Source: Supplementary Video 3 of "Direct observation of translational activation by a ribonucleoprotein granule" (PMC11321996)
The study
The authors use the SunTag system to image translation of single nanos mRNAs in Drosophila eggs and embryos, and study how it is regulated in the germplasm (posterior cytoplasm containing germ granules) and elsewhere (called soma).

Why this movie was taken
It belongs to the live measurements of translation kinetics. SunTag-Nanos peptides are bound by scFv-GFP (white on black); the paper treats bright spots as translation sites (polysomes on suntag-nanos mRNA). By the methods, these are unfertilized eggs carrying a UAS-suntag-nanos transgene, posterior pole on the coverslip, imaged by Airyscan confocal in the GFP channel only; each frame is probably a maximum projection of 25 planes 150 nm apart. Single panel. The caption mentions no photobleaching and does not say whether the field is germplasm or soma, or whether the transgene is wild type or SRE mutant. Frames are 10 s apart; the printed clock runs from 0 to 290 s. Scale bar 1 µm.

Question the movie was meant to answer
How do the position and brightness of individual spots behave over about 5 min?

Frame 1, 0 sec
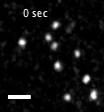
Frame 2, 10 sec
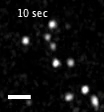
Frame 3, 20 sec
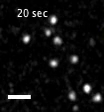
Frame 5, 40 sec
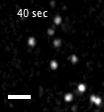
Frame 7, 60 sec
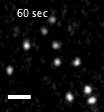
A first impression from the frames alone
Two polysomes about 0.5 µm apart keep almost the same orientation as well as spacing for most of five minutes. Seen in frames: the line joining these two sites stays within roughly 15 degrees of one direction in frames 1-28. It turns noticeably only in frames 29-30, although the pair as a whole wanders by several tenths of a micron. Earlier notes reported the spacing and shared steps but not the fixed axis. Inference: a flexible link or a small freely tumbling particle carrying both mRNAs should reorient much more over minutes. A locked axis points to a larger object that cannot rotate, or to two anchor points on an extended structure such as a filament, membrane tubule or gel. If real, translating nanos mRNAs are not simply free or each on its own small granule. Estimates are by eye and only one pair is available.

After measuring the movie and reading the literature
Two neighbouring translation sites move as a unit
In one fly egg, one pair of protein-synthesis spots half a micron apart wandered together for five minutes while their spacing and direction only wobbled around steady values, probably because both sit on the same or joined germ granules, though this was not seen directly and no other pair clearly repeats it.

The decisive tests cannot be run: this movie has no granule channel and no depth, and holds one such pair. Neither of the two other testable movies clearly repeats the behaviour, and one speaks against it.

Translating nanos mRNAs in fly germ plasm are thought to be held on germ granules. The reader noticed two neighbouring sites that keep the same direction as well as distance. Tracking confirms it for that one pair. In 28 of 28 frames up to frame 28 the joining line lies within 15 degrees of its median (SD 6.8), at a mean spacing of 514 nm. It swings in frame 29, also when the printed clock is masked.

"Locked" is too strong: steps of 12-19 degrees occur throughout and spacing ranges from 385 to 619 nm. But the changes do not add up. Relative displacement levels off near 130-165 nm while each site travels over 300 nm, and angle change stays at 10-14 degrees from 10 to 200 s. That fits an elastic link. The sites share their steps (0.66; 0 of 20,000 shuffles as high; 1 of 33 pairs so coupled), and the value is unchanged after regressing out the other spots' motion, while the next neighbour at 0.6 µm gives 0.12. A first correction by subtraction inflated unrelated pairs and is dropped.

So a small freely tumbling carrier is unlikely, as the reader argued. A filament, tubule or gel is not shown. The other movies temper the claim. In Video 2, with Vasa visible, sites 0.5-0.6 µm apart sit on adjacent or joined granule patches, but their shared steps fall from 0.58-0.67 to 0.37-0.40 once the granule pattern's shift is removed, near the 0.32 of a pair 1.1 µm apart. In Video 4 the one close pair is uncorrelated and turned by over 50 degrees between frames at about 0.5 µm.

The paper reports polysomes on granule surfaces and foci co-moving with granules, and its images show joined granules. Authors told reviewers that spots kept their granules while relative positions changed. Spot-to-spot spacing or angle is not plotted in what I read. A hunchback study saw two sites repeatedly meet and part.

My reading: two mRNAs on one lobed granule or linked granules that cannot tumble (about 50%); main rival, separate granules in the same local gel (about 33%). The cause is inferred. It is a modest extension of known co-movement. The test is 3D tracking with Vasa, comparing pairs on one, touching and separate granules at equal spacing.

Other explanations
1. Two separate granules in the same local gel, moving together as near neighbours: 33%. For: AC and CD also correlate weakly (0.29, 0.35 after regression), fading to about 0 for AD and BD; Video 2 motion is largely shared with the Vasa pattern. Against: BC at 0.6 µm shows only 0.12.

2. Two anchor points on a filament, tubule or ER: 8%. Nothing in these movies tests it; it would also give elastic relative motion.

3. Chance, as the best of many pairs: 8%. For: hand-picked; 0 of 2 other movies clearly repeat it; P=0.016 against a memoryless pair. Against: 0 of 20,000 shuffles reach the step correlation, which survives a 33-pair correction.

4. Artefact (stage drift, ghost, printed clock): 1%. Distant pairs do not share the steps; ghost test empty; masked refit agrees.

5. Freely tumbling small particle or flexible tether: disfavoured, within the projection. A 0.25 µm sphere with the observed step size would turn about 17 deg per 10 s and keep adding (inference, Stokes-Einstein); observed change is 10-14 deg from 10 to 200 s. A short tether pulling the sites to near-zero projected spacing is not seen; the minimum is 385 nm.

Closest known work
Nearest: PMC11321996 (source; opened passages, Methods, figures): same reporter, stable polysome-granule co-movement. Left as new: the spot-to-spot measurement, in one pair, with spacing and angle that level off.

PMC8077512 (opened passages): SunTag-hb in Drosophila embryos; two translation sites that "fuse repeatedly then move apart" (Movie 6, Fig. S5B). Same: two sites staying near each other. Differs: different mRNA, no fixed axis reported, cause left open.

PMC4918342 (opened passages): germ granules up to 500 nm by EM, rich in polysomes; abstract reports homotypic mRNA clusters. Differs: no tracking of site pairs found in the passages.

PMC6375083 (tried, not in the open collection): translating mRNAs at RNP granules, known here only from a reviewer's words.

Lerit and Gavis 2011, Trcek 2020 (not opened; as the authors cite them): nanos mRNA co-moves with germ granules and is mostly immobile.

PMC8064586 (search abstract only): long Oskar anchors germ plasm through actin.

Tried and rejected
Common-mode subtraction as support (AB 0.76): withdrawn, it inflates unrelated pairs too; regression used instead. Video 2 as a repeat: withdrawn, mostly shared drift with the Vasa pattern. Optical ghost: rejected. Clock text moving A in late frames: refit with text masked agrees. Memoryless pair: P=0.001 for independent steps, P=0.016 for shuffled relative steps. Raw angle SD alone: too weak, as wide pairs have small angles from length (AG 3.0 deg at 3.2 µm). Shared brightness changes as a sign of shared depth: AB 0.46, but AC 0.40 and BF 0.54, so not specific.

